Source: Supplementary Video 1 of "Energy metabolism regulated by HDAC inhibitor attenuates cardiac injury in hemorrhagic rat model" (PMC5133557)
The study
The authors use rats with severe blood loss and cultured rat heart myoblasts (H9c2) under chemical hypoxia to ask how the HDAC inhibitor valproic acid (VPA) and the mitochondrial protein MCL-1 relate to energy metabolism and to mitochondria.

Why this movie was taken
It is one of a set of ten live-cell movies comparing mitochondria in hypoxic H9c2 cells with or without VPA, and with MCL-1 overexpressed or silenced or Tim50 silenced. Here the cells carry the empty vector and receive no VPA. Hypoxic injury in the study is induced with CoCl2; how its start relates to the movie clock is not stated. Green shows mitochondria; the label used is not named in the text available. Single panel, DeltaVision microscope, label W=523. The printed clock runs from 0 to about 13 h over 79 frames, so about 10 min apart. Scale bar 25 µm.

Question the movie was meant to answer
Do the shape, distribution and brightness of the mitochondria change over hours in hypoxic control cells without the drug, and if so how and when?

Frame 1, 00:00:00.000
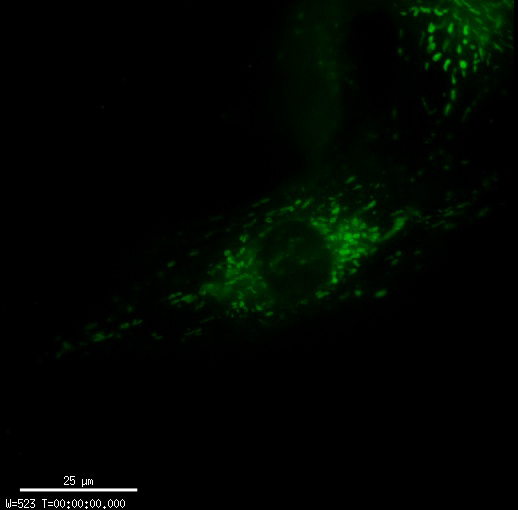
These H9c2 rat heart myoblasts depend on mitochondria whose shape follows the balance between fusion (mitofusins, OPA1) and Drp1-driven fission, while microtubule motors spread them from the nucleus toward the cell tips. In other healthy myoblasts this usually gives long, partly connected tubules. CoCl2 stabilises HIF-1α by blocking its prolyl hydroxylases, so the cell behaves as if short of oxygen even when oxygen is present, and cobalt also raises oxidative stress; both can favour fission, mitophagy and clustering near the nucleus. With empty vector and no VPA, this movie tests what the mitochondria do without drug or added MCL-1.

The central spindle-shaped cell, roughly 100 µm long, already holds mostly separate short rods and granules about 1–2 µm long. They pack densely at both poles of the dark oval nucleus and thin out in files along the cell's long axis, probably following microtubules, so transport tracks seem intact. The neighbour at the upper edge has bright, plump ovals at its margin and thinner threads inside. A third cell shows only diffuse haze, being either out of focus or poorly labelled. The fragmentation may be early hypoxic injury or this cell's baseline; one frame without a pre-CoCl2 reference cannot say.

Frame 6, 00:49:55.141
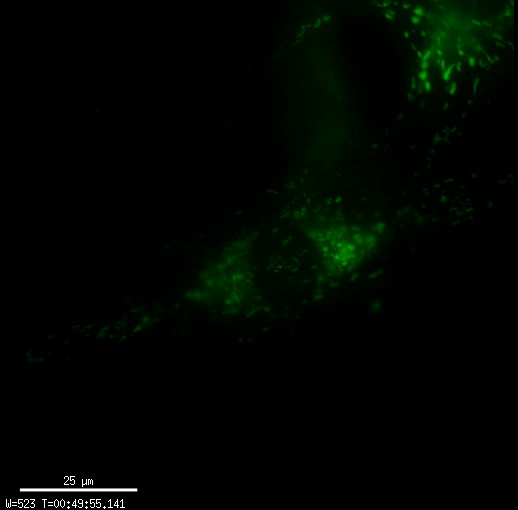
The central myoblast keeps its mitochondria as separate short rods and granules through these 50 minutes, without collapse around the nucleus, but its label already fades. By 00:39, at sharpness similar to the start, the signal around the nucleus is about a quarter lower. Bleaching, dye loss or partial depolarisation could cause this; the upper neighbour's plump bodies stay nearly as bright, so uniform bleaching alone fits poorly. Mitochondria still pack at both nuclear poles and run in files to the far tip, so microtubule-based distribution probably still works. The hazier perinuclear masses and finer dots at 00:49 are not good evidence of new fission: the thin cell tip and the small mitochondria across the nuclear area are now sharp, which points to a lower focal plane.

The files along the upper flank of the central cell have thinned, which could be early withdrawal toward the nucleus, but focus could also explain this. The nucleus itself shifts about 2 µm toward the far tip. The upper neighbour rearranges its plump marginal ovals, and the trailing chain they formed is no longer seen, so its organelles are probably mobile, although the lower plane may hide the chain. The hazy third cell now shows a string of rods at its edge, so it is labelled and mostly out of focus.

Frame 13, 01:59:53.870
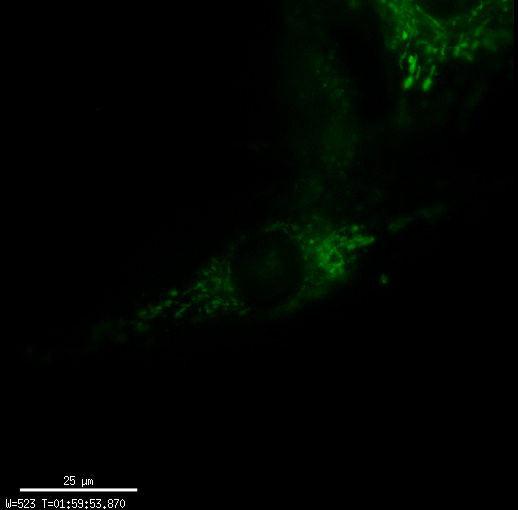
The central myoblast carries its nucleus about 4 µm toward the cell's far tip, away from its neighbours, while fine particles on the substrate stay put; the cell body is therefore beginning to move along its own spindle. At comparable focus, the mitochondria on the far side of the nucleus change over the hour from a broad cluster of granules into narrower files, which lamella retraction or microtubule bundling could produce. On the neighbour side, one slender file stands out at 01:49; the rods scattered around it are faint there, and focus limits any reading of their loss. The blurred tips at 01:59 reflect a higher focal plane, not withdrawal: sharp mitochondria lay there ten minutes ago.

The central cell's label falls further, to a little over half its 00:00 level, through both sharp and blurred planes, so focus alone does not explain the loss. The upper neighbour's plump bodies do not fade with it. Short rods still dominate the central cell, with some thin threads beside the nucleus, so fragmentation is not clearly advancing. A ring about 3 µm across at the neighbour-side pole may be a looped mitochondrion, seen in other stressed cells, or several organelles around a vesicle.

The upper neighbour brings its nucleus into view, with threads around it and fewer plump marginal ovals. Long threads sharp in its thin margin at 01:49 are out of focus ten minutes later.

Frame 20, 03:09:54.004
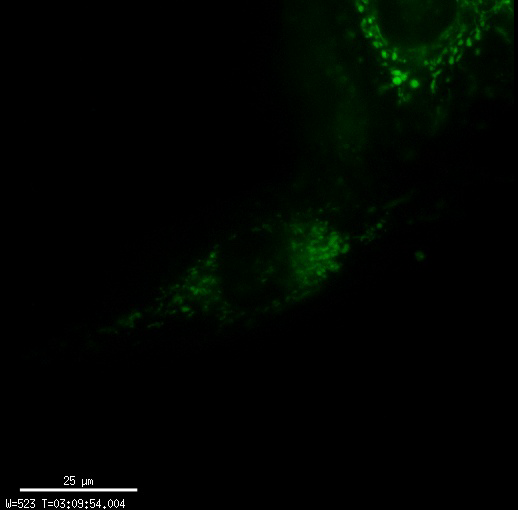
The upper neighbour now gives the stronger sign of mitochondrial remodelling. At its margin, elongated plump bodies give way to rounder ones about 2 µm across, which cluster by 02:39 and persist through several focal planes. Around its nucleus, many mitochondria are now separate ovals, though rods and threads remain. Swelling with fission, perhaps from cobalt-driven oxidative stress, would fit; fused clumps or mitochondria being digested could look alike.

The central myoblast does not clearly fragment further. Its nucleus moves another 3 µm or so toward the far tip, and the edge of the mitochondrial pool facing the neighbours draws back about 5 µm in the same direction, mostly after 02:19. Particles fixed to the substrate do not shift, so this is cell movement: the side facing the neighbours behaves as a trailing side, and its mitochondria are probably carried along with the cytoplasm rather than collapsing onto the nucleus. Scattered rods are visible on that side at 02:09 and two files later. The ring is no longer distinguishable.

The central cell's label, which had almost halved over the first two hours, now holds steady even when focus is good, while the upper neighbour's bodies stay bright. A stable remainder argues against continuing loss of label or potential in this interval.

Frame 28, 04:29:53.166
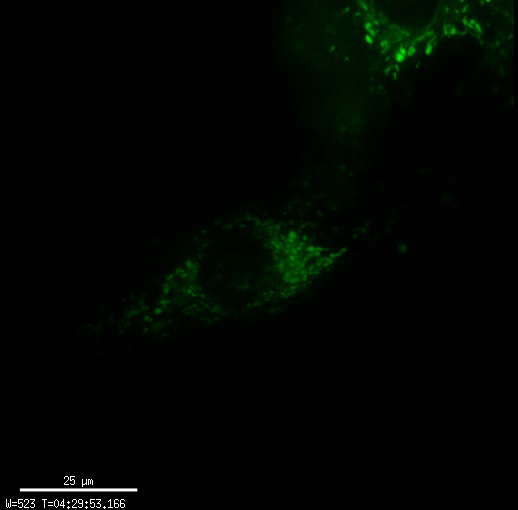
The central myoblast holds its fragmented but polarised mitochondrial network, without collapse around the nucleus, while its cell body keeps moving. The nucleus travels another 4 µm toward the far tip. Particles fixed to the substrate stay where they were, so this is translocation of the cell; a bright spot beside the trailing side moves almost equally, so it probably rides with the cell. The neighbour-side pool tapers into a short point only in the last ten minutes, when a focus change could explain it. Rods persist in the thin zone beyond it to 04:19 and become sparse afterwards, so withdrawal of the trailing process is a possibility.

The upper neighbour's swollen bodies change shape rather than enlarging steadily. The rounded bodies persist to 03:39, then ovals and plump clusters predominate among them at 03:49–04:29, alongside short rods and threads. This weakens my reading of progressive swelling: reversible swelling, fusion or reorientation would fit, as would a different focal plane. Both cells hold their label steady over this interval; because the label is unnamed, retained signal cannot prove retained membrane potential.

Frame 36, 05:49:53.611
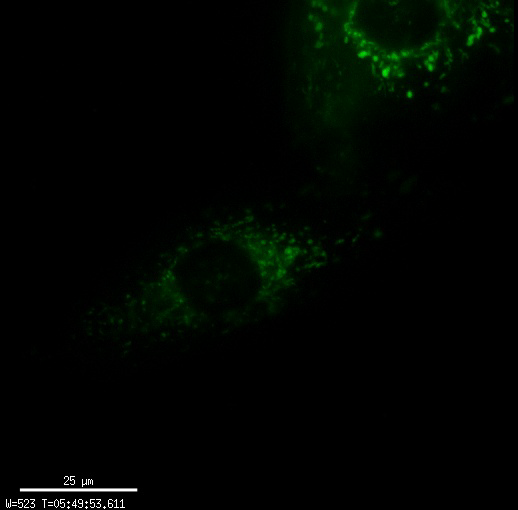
The central myoblast still keeps a fragmented, polarised network, with mitochondria at both nuclear poles and no perinuclear collapse. Its nucleus stays nearly still until 05:19, then moves about 4 µm further toward the far tip by 05:49 while substrate particles stay put, so the cell advances in steps. The neighbour-side pool loses its tapered point by 04:59 and varies between granules and short rods, with rods lying beyond it again at 05:49, so the trailing process has not simply emptied. Rounder dots are prominent from 04:59: about half of the resolved bodies now measure under 1 µm at 04:59 and 05:49, against under a third at 04:29, but rods return between, so further fission is likely rather than established. The cell is about a tenth dimmer at the end.

The upper neighbour again changes organelle shape: marginal clusters give way to rods and elongated ovals around 04:59–05:19, then compact round bodies, some lying apart by 05:49, with threads persisting by the nucleus. Recurring shapes fit reversible swelling or fission and fusion better than one-way rupture, though focus contributes.

The third cell, until now mostly haze, begins to resolve: dots and short rods appear in it by 05:29–05:49, so the cell or the focal plane is shifting.

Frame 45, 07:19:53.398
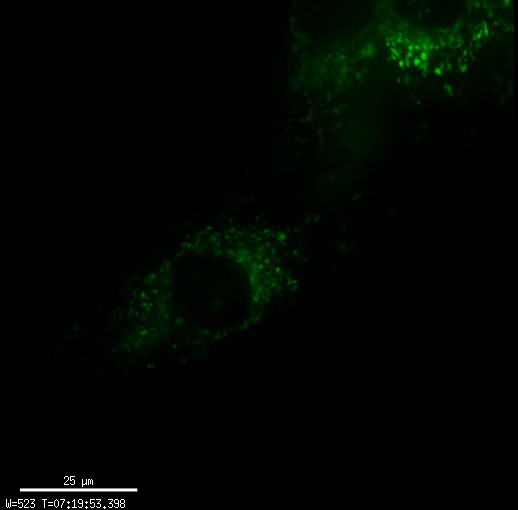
The central myoblast now draws its trailing mitochondrial pool, on the side facing its neighbours, nearer the nucleus. Measured from the nucleus, the pool's edge shortens by about 5 µm by 06:19, while the nucleus is nearly still, then stays blunt through several focal planes to 07:19. Small dots become more prominent, with some short rods remaining. Retraction of the trailing side in a cell moving the other way is the simplest explanation; net minus-end (dynein-driven) transport could also contribute. The far-side pool stays populated, so this is modest compaction, not full perinuclear collapse. Its nucleus moves again, by about 2 µm, only in the last ten minutes.

The third cell sharpens further, with many rods by 06:09 and slender threads from 06:29; a dark oval, probably its nucleus, enters from about 06:39. Its longer mitochondria suggest that fragmentation is uneven between cells. The upper neighbour's nucleus shifts about 6 µm away from the central one, against a stationary substrate, so the cells still crawl. Its ovals, rods and threads keep their strong label, with no progressive swelling.

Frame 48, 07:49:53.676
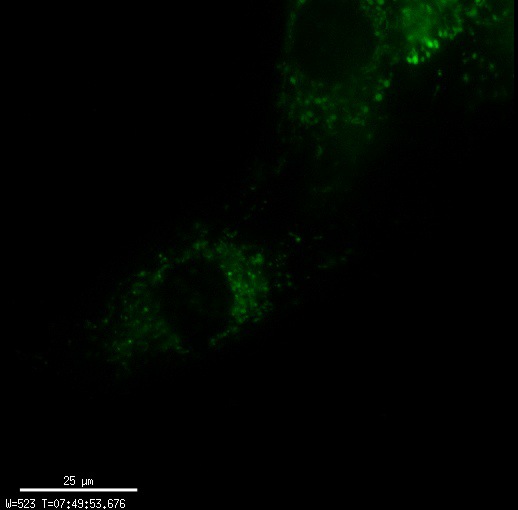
The third cell moves its nucleus about 9 µm in the direction of the central cell. Because the central nucleus retreats by 3–4 µm over the same half hour, the gap between them closes by only about 5 µm. The upper neighbour's bright mitochondrial pool moves the opposite way from the third cell. These myoblasts are therefore still crawling or changing shape under hypoxia.

The third cell's threads and branched rods, prominent at 07:19–07:29, give way to curved or looped forms by 07:39, then mainly to round bodies about 1–1.5 µm wide around the lower nuclear pole. A pair of these bodies persists from 07:39 to 07:49. Local fission and swelling could make them, but the moving cell and changing focus may simply expose a different perinuclear population. This weakens my suggestion that its mitochondria are spared from fragmentation.

The central myoblast keeps its trailing-side pool compact against the nucleus, with rods still lying beyond it toward the third cell, and its far-side pool populated. Compaction therefore holds without becoming collapse, and no cell clearly loses label in this interval.

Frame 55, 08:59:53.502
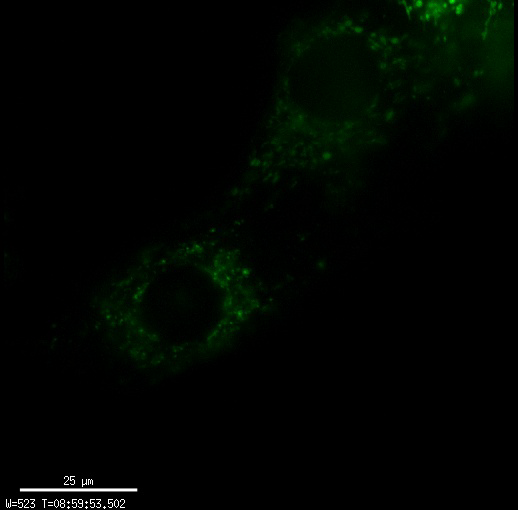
The third cell first slides sideways, then resumes its approach to the central myoblast. The distance between the two nuclei holds near 63 µm until about 08:29 and then closes by about 5 µm, while the upper neighbour's bright pool withdraws almost out of view. From 07:59 to 08:49 it aligns rods in files along the flank facing the central cell, probably on microtubules in a process, so crawling and organelle transport still work. Some rods I assigned to the central cell's trailing zone lie in line with these files and may belong to this process.

The third cell's round bodies, prominent until 08:09, give way to mixed short rods and granules by 08:39, with a few round bodies left. This argues against one-way swelling, though focus contributes. The upper neighbour's region still contains threads several micrometres long.

The central myoblast distributes its granules more evenly around a rounder-looking nucleus, which moves another 3 µm or so away from the third cell. The far-side pool shortens by perhaps 4 µm, partly because the nucleus advances into it, so the cell now looks more rounded than spindle-shaped; whether mitochondria also gather toward the nucleus remains tentative. No cell shows sustained loss of label in this interval.

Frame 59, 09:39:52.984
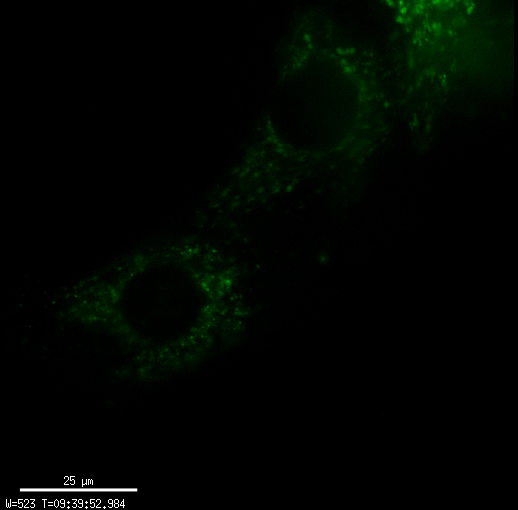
The third cell keeps advancing on the central myoblast, now with its mitochondria gathered into the leading side. Its nucleus closes about 5 µm more of the gap, mostly from 09:09 to 09:19, then keeps pace as the central nucleus moves off. By 09:29–09:39, its short rods fill a tapering wedge pointing at the central cell, many aligned along it. Microtubule transport into a protrusion, or simple carriage with the cytoplasm, could do this; either implies that motility still has enough ATP.

The upper neighbour's bright pool spreads back into view from 09:19, with rods and ovals trailing in files toward the third cell, so its withdrawal was reversible.

The central myoblast stays fragmented: granules around 1 µm surround its nucleus, with few rods. On its far side, in its direction of travel, the mitochondrial pool extends again from 09:09, reaching at least 12 µm beyond the nucleus by 09:39 and tapering. The nucleus itself jumps about 4–5 µm that way, mostly after 09:19. A new leading process drawing the nucleus after it would explain both, so the far-side shortening at 08:59 was transient. Fragmentation without lasting perinuclear collapse remains the best reading, and no cell clearly loses label over these 40 minutes.

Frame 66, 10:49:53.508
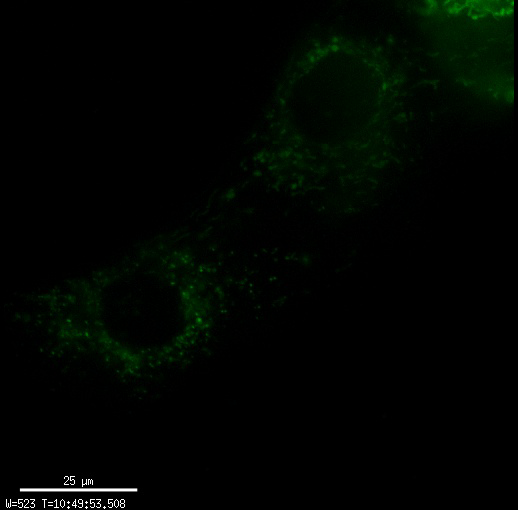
The third cell reverses its advance. The distance between its nucleus and the central one holds near 53 µm until about 10:19, then widens by roughly 7-8 µm, fastest in the last ten minutes. Its wedge draws out into files, with threads several micrometres long by 10:29-10:39 that reach the central cell's flank. By 10:49 its rods lie in a blunt mass below its nucleus, leaving only thin threads in the gap. A stretched, retracting process would explain this; these threads could belong to either cell. So the wedge was not a lasting advance.

The central myoblast moves its nucleus another 4 µm away until about 10:29 and then pauses, so the later widening comes from the third cell. It looks more clearly granular, with about half of the resolved bodies under 1 µm, and such dots spread about 25 µm beyond its nucleus on the trailing side, facing the third cell, mainly from 10:29. A sharper view of the thin zone may help reveal them, but this argues against lasting compaction on that side. Because thin threads stay resolvable nearby, blur alone cannot explain the dots, so fission is likelier, though not seen directly. No cell loses its label in this interval, apart from the upper neighbour's bright pool shifting partly out of view.

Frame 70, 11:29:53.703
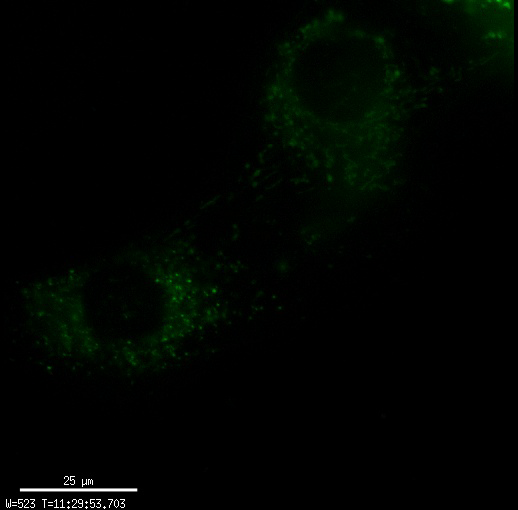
The central myoblast and the third cell part by another 5 µm between their nuclei, but in two steps and ever more slowly. Until about 11:09 the third cell's nucleus backs away while the central one is nearly still; then the central nucleus moves about 4 µm in its usual direction of travel, while the third nucleus turns and drifts slightly after it. Both shift against background particles that hardly move, so this is cell movement.

The third cell is not simply retracting, as I suggested at 10:49. While its nucleus moves back, a small mitochondrial cluster at the edge of its faint cytoplasmic lobe moves outward by about 6 µm, mostly after 10:59. The cell is probably spreading forward as its nucleus is repositioned, carrying mitochondria with the cytoplasm or along microtubules. Separate rods still bridge the gap, and curved threads appear on its opposite flank by 11:19.

The central cell stays granular, with dots dense on both sides of its nucleus. Most of the dots far out on its trailing side disappear by 11:09, but a few return later, so focus may explain this better than withdrawal. Its far-side pool blurs at the end, without convincing label loss or perinuclear collapse.

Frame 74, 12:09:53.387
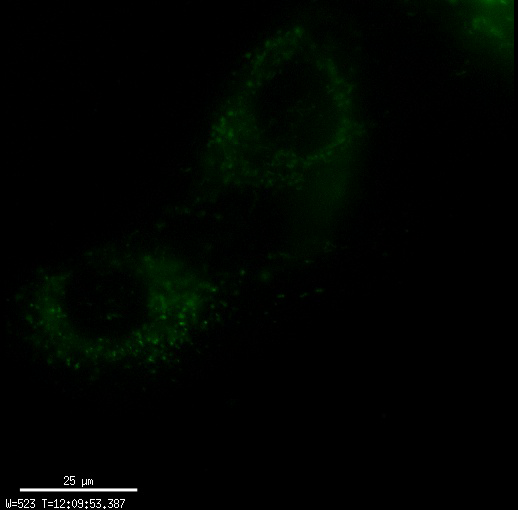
The third cell sends its nucleus about 11 µm back toward the central myoblast, nearly all after 11:39. A background speck stays put, so this is cell movement. The central nucleus keeps moving off by about 4 µm, so the gap between them closes by only about 8 µm. The separation I described at 11:29 was therefore temporary. The front of the third cell's mitochondrial pool hardly advances, so the nucleus catches up and the pool ahead of it shrinks from about 14 to 7 µm. Its far lobe persists, with rods at or just beyond the edge. This fits a cell that spreads first and then pulls its nucleus forward, probably by actomyosin or microtubule motors. A thread trails behind until 11:59, perhaps in a retracting tail, though it could belong to the upper neighbour.

Curved mitochondria form a swirl beside that nucleus at 11:59 but become clumps ten minutes later, so it is not lasting remodelling.

The central cell stays granular. Its nucleus advances into the far-side pool, shortening it without collapse around the nucleus. The signal looks softer in both cells, but with focus changing, this is not convincing label loss.

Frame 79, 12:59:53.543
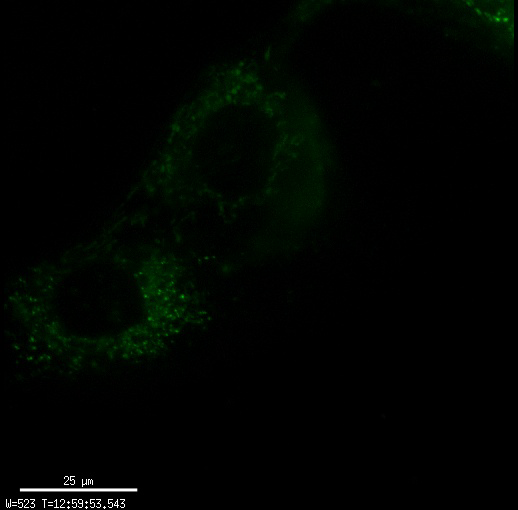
The third cell now translocates as a whole toward the central myoblast: its nucleus closes another 14–15 µm, pausing only around 12:29–12:39, while a background speck stays put. Its mitochondrial front advances too, unlike in the previous interval, and by 12:59 files of rods and threads reach the central cell's upper flank. Mitochondria probably move along microtubules in the leading process. Behind, a strand containing an elongated mitochondrion becomes clear from 12:39, probably a stretched tail, though it may include the upper neighbour's edge. Overlap or contact is possible, but fusion of the myoblasts is not shown.

The third cell keeps granules behind its nucleus and short, sometimes branched threads ahead, so fragmentation is uneven. The central cell stays granular around its nucleus, without collapse, and its nucleus hardly moves. Both signals return when focus recovers, arguing against further loss now, although the central cell remains at about half its 00:00 brightness. Over 13 h, it has carried its nucleus about 43 µm away from where it began, and its mitochondria have gone from mixed rods of about 1.5 µm toward dots of about 1 µm, consistent with gradual net fission. Without a normoxic control, hypoxia cannot be assigned as the cause.

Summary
These H9c2 myoblasts shape their mitochondria through fusion and fission, and probably distribute them along microtubules. At 00:00 the central cell already holds separate short rods and granules at both nuclear poles, with files running out along its spindle. Its label falls to a little over half by 02:00 and then changes little. Small dots become more frequent from about 04:00–05:00, with relapses; from about 10:00 roughly half of the resolved bodies are under 1 µm, against about a fifth at the start, and this persists to 12:59. Meanwhile the cell crawls: its nucleus travels about 43 µm into its far process, away from the neighbours, while substrate particles stay fixed. Its mitochondrial territory changes from a long spindle to a broader ring around the nucleus. On the trailing side it reaches about 23 µm from the nuclear centre at the end, against about 43 µm at the start; on the far side most of it shrinks from within about 38 µm to within about 16 µm by 08:59, with ample field still visible. The upper neighbour forms rounded bodies about 2 µm wide near 03:09, later mixed with ovals, rods and threads. The third cell approaches from 07:19, retreats after 10:19 and returns after 11:39. Fission, probably outpacing fusion in the central cell, fits best.

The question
The movie answers this partly. Shape changes gradually in the central cell: mixed rods and granules, typically about 1.5 µm long, become mainly fine dots near 1 µm by 10:49 and 12:59, at matched sharpness; no single fission event is seen. Distribution changes from long polar files to a shorter, broader territory. Because the cell crawls and rounds up at the same time, retraction of its processes explains much of this, rather than collapse onto the nucleus. In another no-drug control movie (Video S5) a cell keeps files out to both tips for 9 h, so the shortening is not general. Brightness does change: the central cell loses nearly half its signal in two hours, at good focus too, then plateaus, while the upper neighbour's bodies stay bright until about 07:40. Uniform bleaching alone fits poorly, but the cause is open: with potential-dependent dyes, bleaching and loss of membrane potential are mixed [PMC8161535], and the marker here is unnamed. Overall signal also fades in other movies of the set, including the VPA-treated one (Video S2). Cobalt drives Drp1-dependent fragmentation in kidney HK-2 cells [PMC6063935], but with few cells and no normoxic or pre-CoCl2 reference, neither hypoxia nor repeated illumination can be assigned as the cause here.

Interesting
First, neighbouring cells differ: at 10:49 and 12:59 the central cell is mostly dotted while the third retains rods and threads. Uneven stress or a different cell-cycle stage could explain this. I am moderately confident of the difference, less of its cause. Z-stacks of many cells with HIF-1α and phospho-Drp1 staining would test it.

Second, the cells stay motile, and a nucleus can move separately from its mitochondrial front: the third cell's retreats by 11:29 while its lobe advances, then catches up by 12:09. Actomyosin or microtubule motors could reposition it, implying some usable ATP. I am confident of the movement. Membrane and nuclear labels, an ATP sensor and blebbistatin or dynein inhibition would test the mechanism.

Third, rounded bodies in the upper neighbour at 03:09 and the third cell at 07:49 later become less prominent. Reversible swelling, fission followed by fusion, or mitophagy are possible. My confidence is low because the focal plane changes. Photoactivated matrix label with LC3 and lysosome markers, in fast z-stacks, would separate these.

